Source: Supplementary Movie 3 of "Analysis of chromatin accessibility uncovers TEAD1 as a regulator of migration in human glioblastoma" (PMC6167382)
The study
The authors map open chromatin in stem-like cells sorted from human glioblastoma, choose the transcription factor TEAD1 for testing, and alter its level in patient-derived glioblastoma cells to examine cell behaviour, including migration.

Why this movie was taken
It is one of a set of spheroid dispersion assays (control, TEAD1 knockout, and knockout cells given back a single gene). Here the cells are CRISPR-Cas9 TEAD1-knockout cells infected with a lentivirus that overexpresses Myc-DDK-tagged TEAD1; the line is probably G-13063. Spheroids grown for about a week in low-adherence conditions were placed on poly-D-lysine, with laminin according to the matching figure, in serum-free medium without EGF or bFGF. Single panel, greyscale transmitted-light view, no fluorescent marker. Imaged live on an In Cell Analyzer 2200, one image per hour, 30 images, about 0 to 30 h (stated for Movie 1; this one used similar parameters). No clock or scale bar is visible in the frames supplied.

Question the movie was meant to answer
How do the spheroids and their cells behave over time on the substrate when TEAD1 is supplied to knockout cells?

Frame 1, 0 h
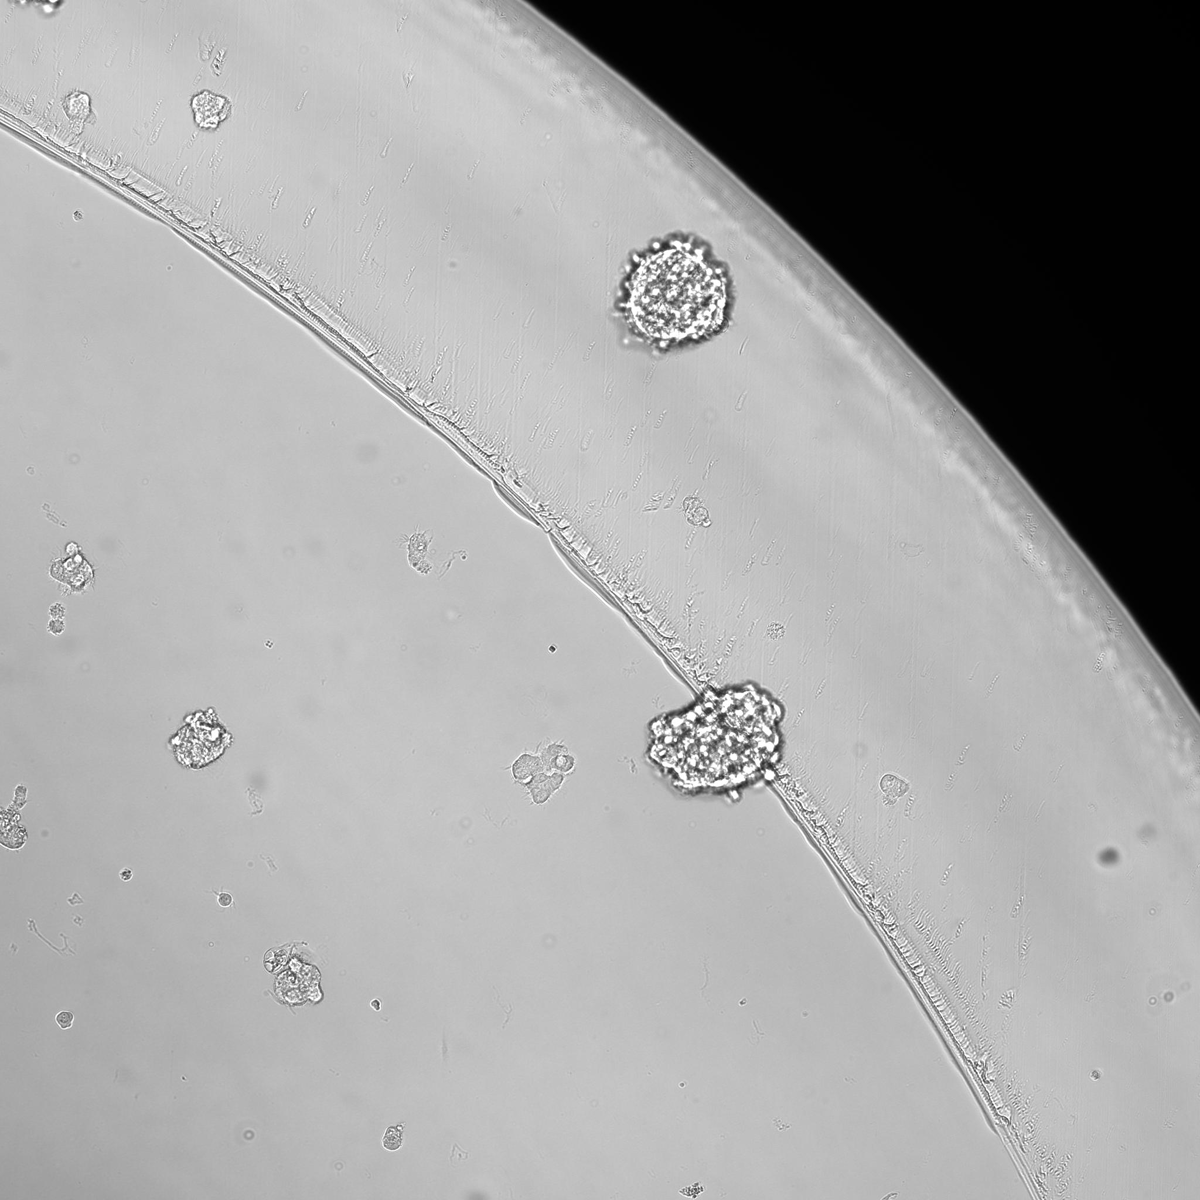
Glioblastoma stem-like cells grow without adhesion as spheroids, held together by cell-cell contacts. On laminin, such cells usually engage integrins, build actin-driven protrusions and crawl outward, so dispersion reflects a contest between cohesion within the cluster and traction on the substrate. TEAD1 binds DNA and, with coactivators such as YAP and TAZ, is known from other systems to control adhesion, cytoskeletal and matrix genes. These cells lost their own TEAD1 and received a tagged copy, so the assay asks whether restoring it supports migration. Because EGF and bFGF are absent, outgrowth should depend less on mitogen-driven proliferation.

At this moment the cells remain largely aggregated. Two large spheroids are compact and thick enough to scatter light strongly, and the rounded cells studding their rims have sent no migrating cells onto the surrounding surface. Smaller clusters and a few single cells lie nearby; some clusters are thinner and flatter-edged, perhaps beginning to attach, though one frame cannot show this. One large spheroid straddles a curved ridge in the well, which could guide or hinder its cells, and the fine streaks beside that ridge look like substrate marks rather than cell processes. This is the pre-dispersion baseline.

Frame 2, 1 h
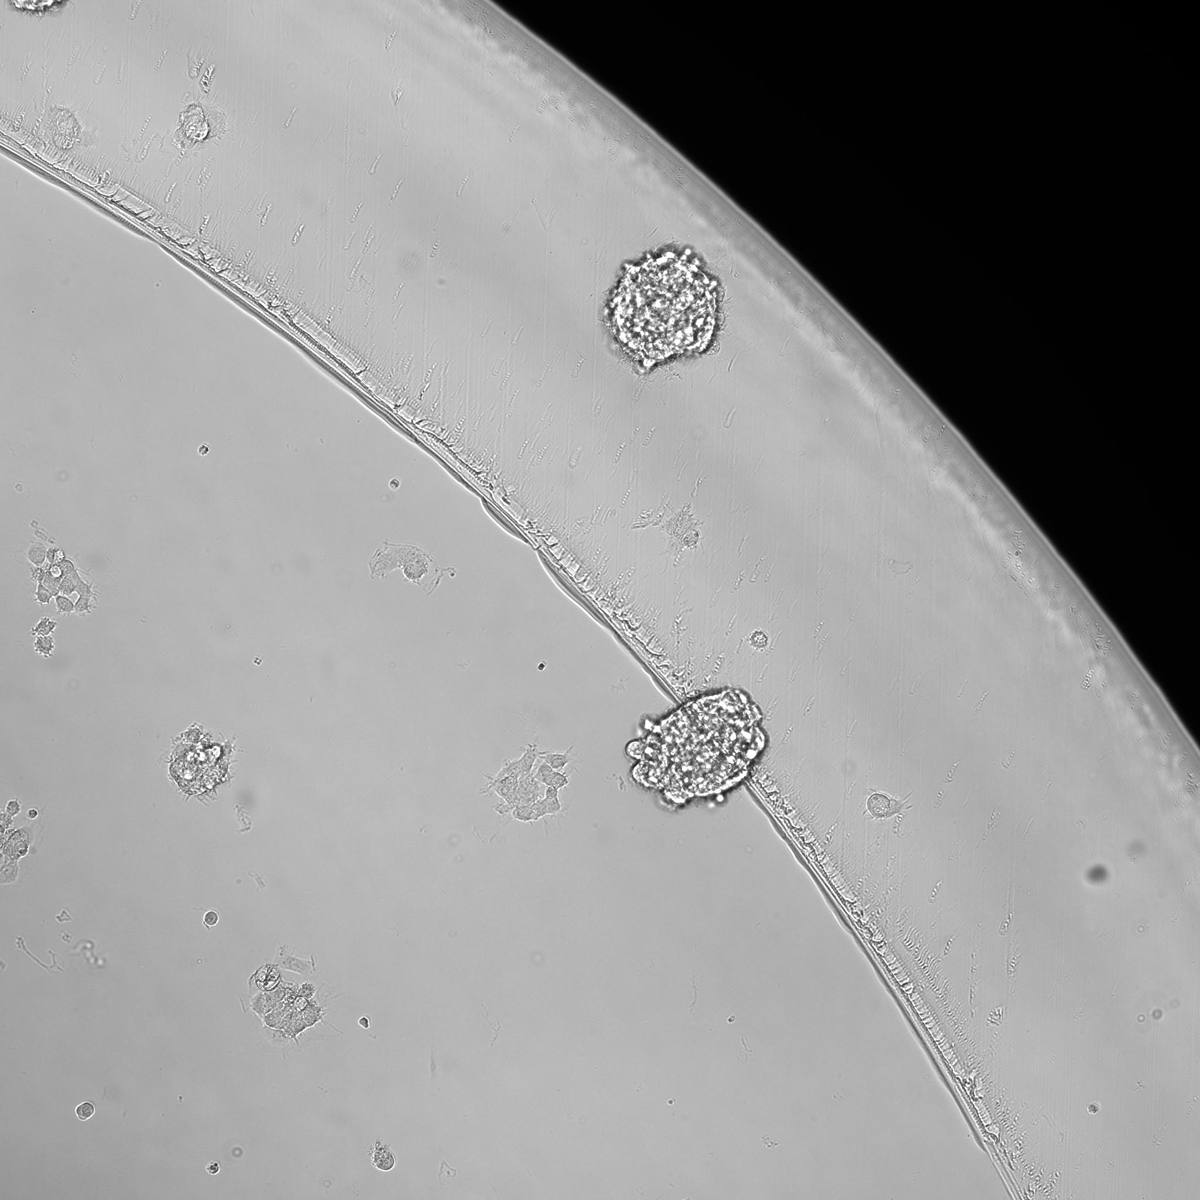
The cells are moving from passive contact with the coating to active adhesion and spreading, and the smallest aggregates lead. In one hour several small clusters have flattened, lost contrast as they thinned, and put out spiky or sheet-like edges. This supports the earlier suspicion that the thin clusters were attaching. Protrusions this fast probably come from actin polymerising behind newly engaged integrins, with poly-D-lysine aiding initial contact. Any TEAD1 effect would more likely lie in the adhesion and cytoskeletal proteins already made than in transcription begun on landing.

The large spheroids lag, probably because only their basal cells touch the substrate while cell-cell cohesion holds the rest. The one on the outer side of the ridge now shows a faint fringe of fine processes at its base, but the one straddling the ridge still has rounded rim cells. No cell has clearly migrated away from either. The common shift of all objects is field drift, not migration.

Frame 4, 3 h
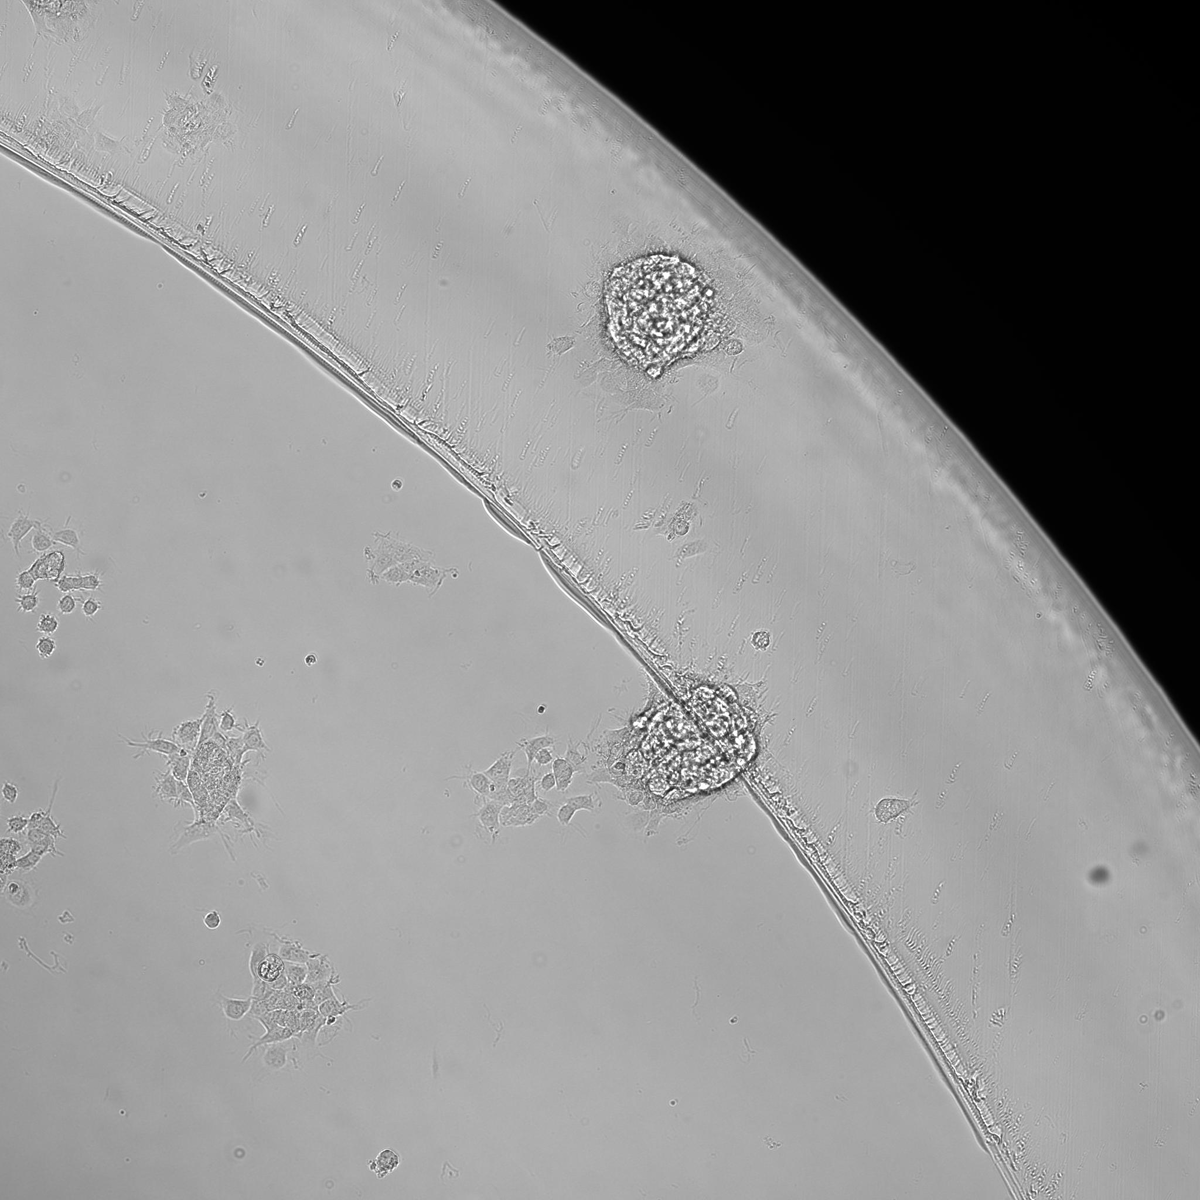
Dispersion has begun: basal cells of both large spheroids are now winning traction on the coating while the upper mass still holds together. The outer spheroid put out thin processes by 2 h, and by 3 h it has a skirt of flattened cells, a few of them at or just beyond its edge. The ridge-straddling spheroid followed about an hour later, with a spiky fringe on both sides of the ridge, so the ridge has not blocked attachment. Both cores keep nearly their full width, so cells are probably peeling from the base rather than the whole mass collapsing.

Small clusters are further along. One compact cluster became a star of radiating cells, and others loosened into neighbours separated by gaps, implying weakened cell-cell contacts or crawling forces that exceed them. Two hours is too short for proliferation to explain this. A lone cell stretched out and then shortened again, consistent with trial protrusion and retraction. Without the knockout alongside, none of this can yet be credited to TEAD1.

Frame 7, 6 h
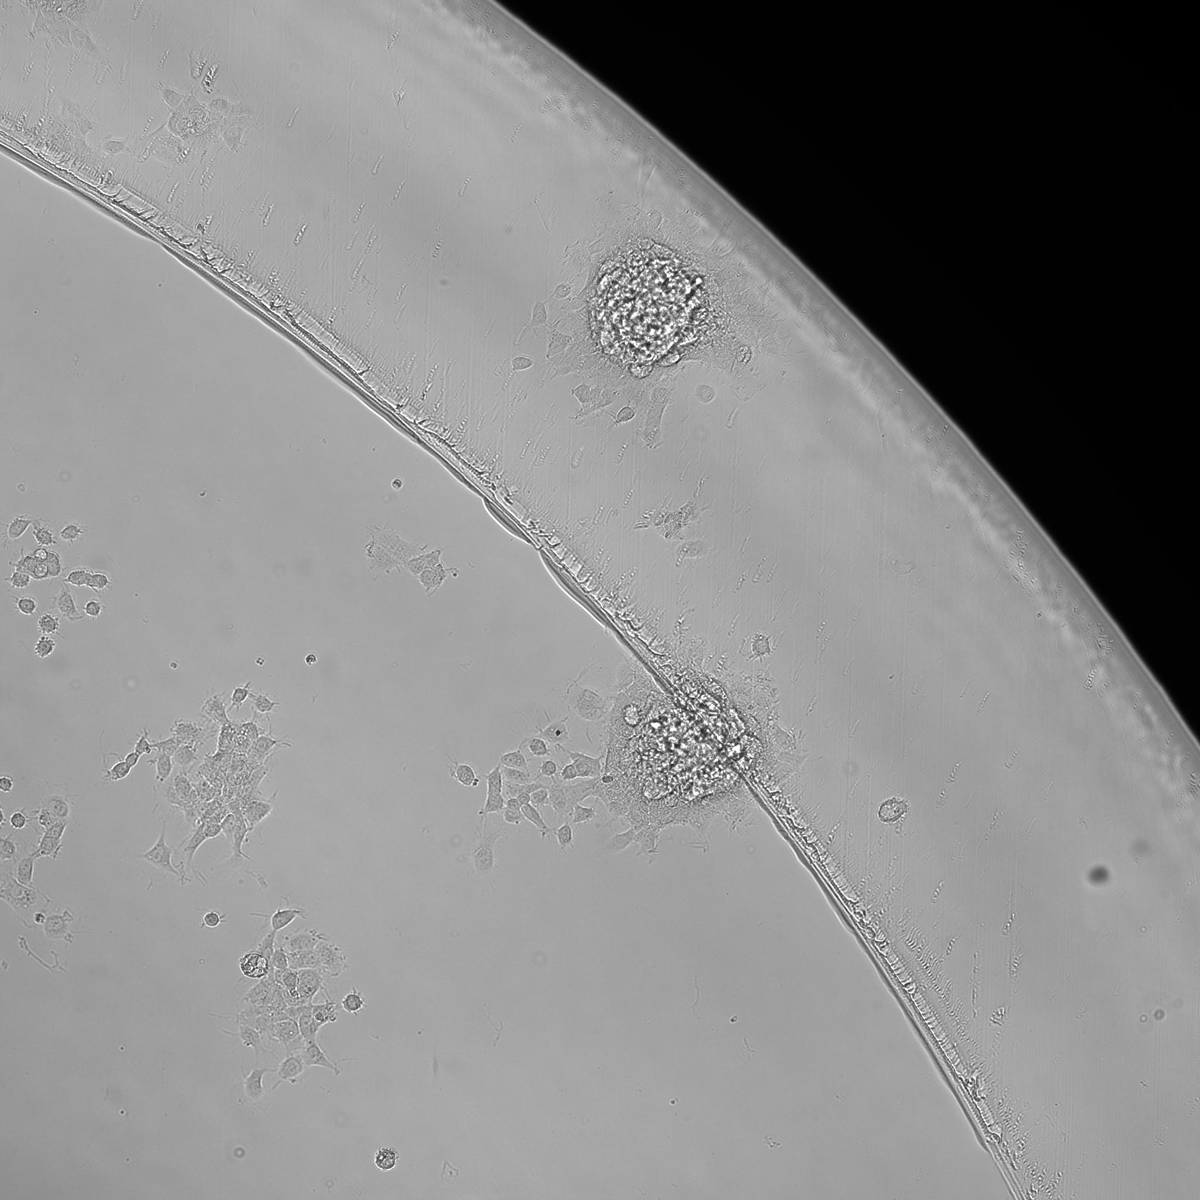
The system is passing from attachment to real migration, and cohesion is now giving way inside the large spheroids too. The ridge-straddling spheroid has lost its sharp rim: its thick core has shrunk by roughly a tenth within a wider skirt of flattened cells. Upper cells are probably moving down and outward as basal cells pull, so my earlier "peeling from the base" picture no longer suffices here. The outer spheroid keeps its core width, though its edge has roughened, and several cells now lie clear of it with open substrate between.

Spreading also creates new contacts. The small cluster inside the ridge has loosened toward the ridge-straddling spheroid, and from about 4 h its cells bridge to the advancing skirt. Cells on that side therefore come from two aggregates. Elsewhere, the former star has lost its compact centre, sending out a short file of touching cells and a separate spread cell. Contacts are loosened rather than abolished.

Motility is uneven. A lone cell with a leading process at 3 h has rounded up, and a group of spiky round cells has barely moved. Rounding probably reflects retraction or weak adhesion, though mitosis is possible; no division is visible.

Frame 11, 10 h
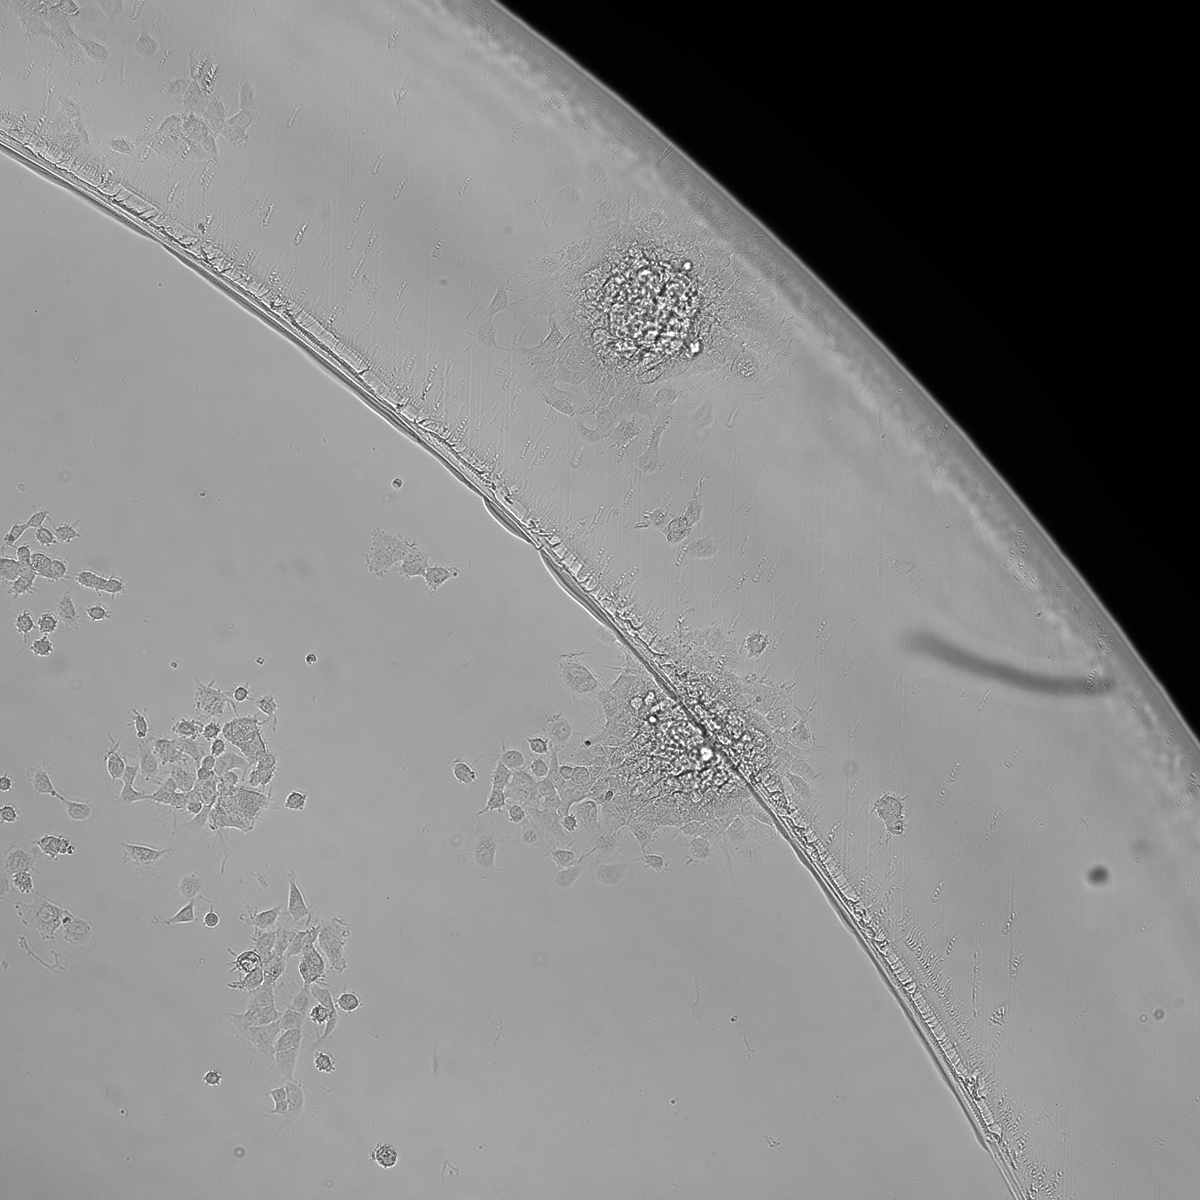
The large spheroids keep converting three-dimensional cohesion into two-dimensional spreading, and the ridge-straddling one is furthest along. Its thick mass has thinned enough to show the ridge running through it, while its skirt has widened. This supports the earlier idea that upper cells settle and move outward as basal cells pull. On the inner side the skirt has merged with the neighbouring small cluster into one patchy sheet, so many separate cells there probably came from that cluster and cannot be counted as shed by the spheroid. The outer spheroid still holds a thick core, only slightly narrower, but its cells look coarser and less tightly packed, and its skirt reaches further. A few bright round bodies on both may be poorly attached, dividing or dying cells; brightfield cannot separate these.

Small clusters disperse less steadily. One has drawn in its long processes and partly regrouped into flat patches even as cells leave its edge; another has strung out. Contacts are therefore probably broken and remade, with frequent changes of direction limiting net travel. The lone cell beyond the ridge stayed round until about 9 h and is now elongated, lobed and spiky, a partial respreading. Spiky round cells elsewhere persist, possibly reflecting uneven adhesion or TEAD1 expression.

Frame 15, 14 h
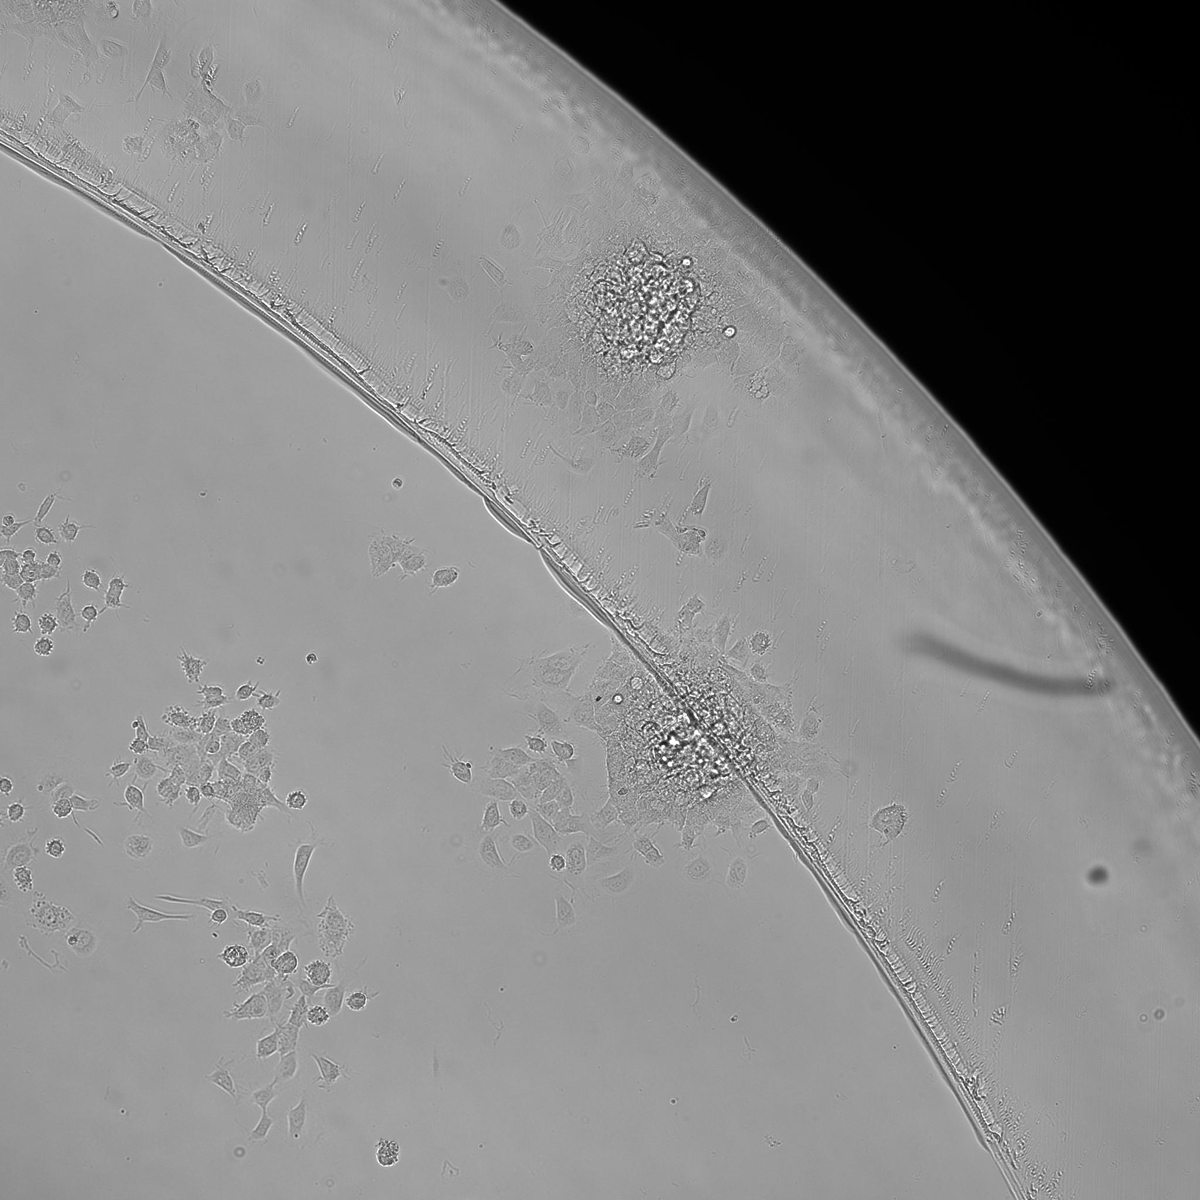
Traction is now pulling cells out of contact with one another, and some migrants are taking on a polarised crawling shape. At the edge of the lower small cluster, several cells have stretched into spindles with long, thin processes, which first showed around 11-12 h and were prominent by 13 h. Others have spread apart at its far end. Such shapes suggest a persistent leading protrusion with a slowly releasing rear, probably through actomyosin contraction and adhesion turnover. Elsewhere a joined pair has separated, and one cell has left a flat patch.

The merger inside the ridge is coming undone. The ridge-straddling spheroid's inner sheet now ends in a smooth, continuous margin, with open substrate between it and many cells of the small cluster it had joined. Contacts within the sheet apparently outlast those made with the newcomers. Beyond the ridge, separate cells from the spheroid itself stand farther out. Its thick core, down to about three-quarters of its early area by 12 h, shows no clear further shrinkage. The outer spheroid's core also holds its width despite more flattened cells beyond it, and a bright round body has slipped off its rim by 14 h, probably poorly attached.

Dispersion is not one-way, because the upper small cluster contains more rounded, spiky cells than before.

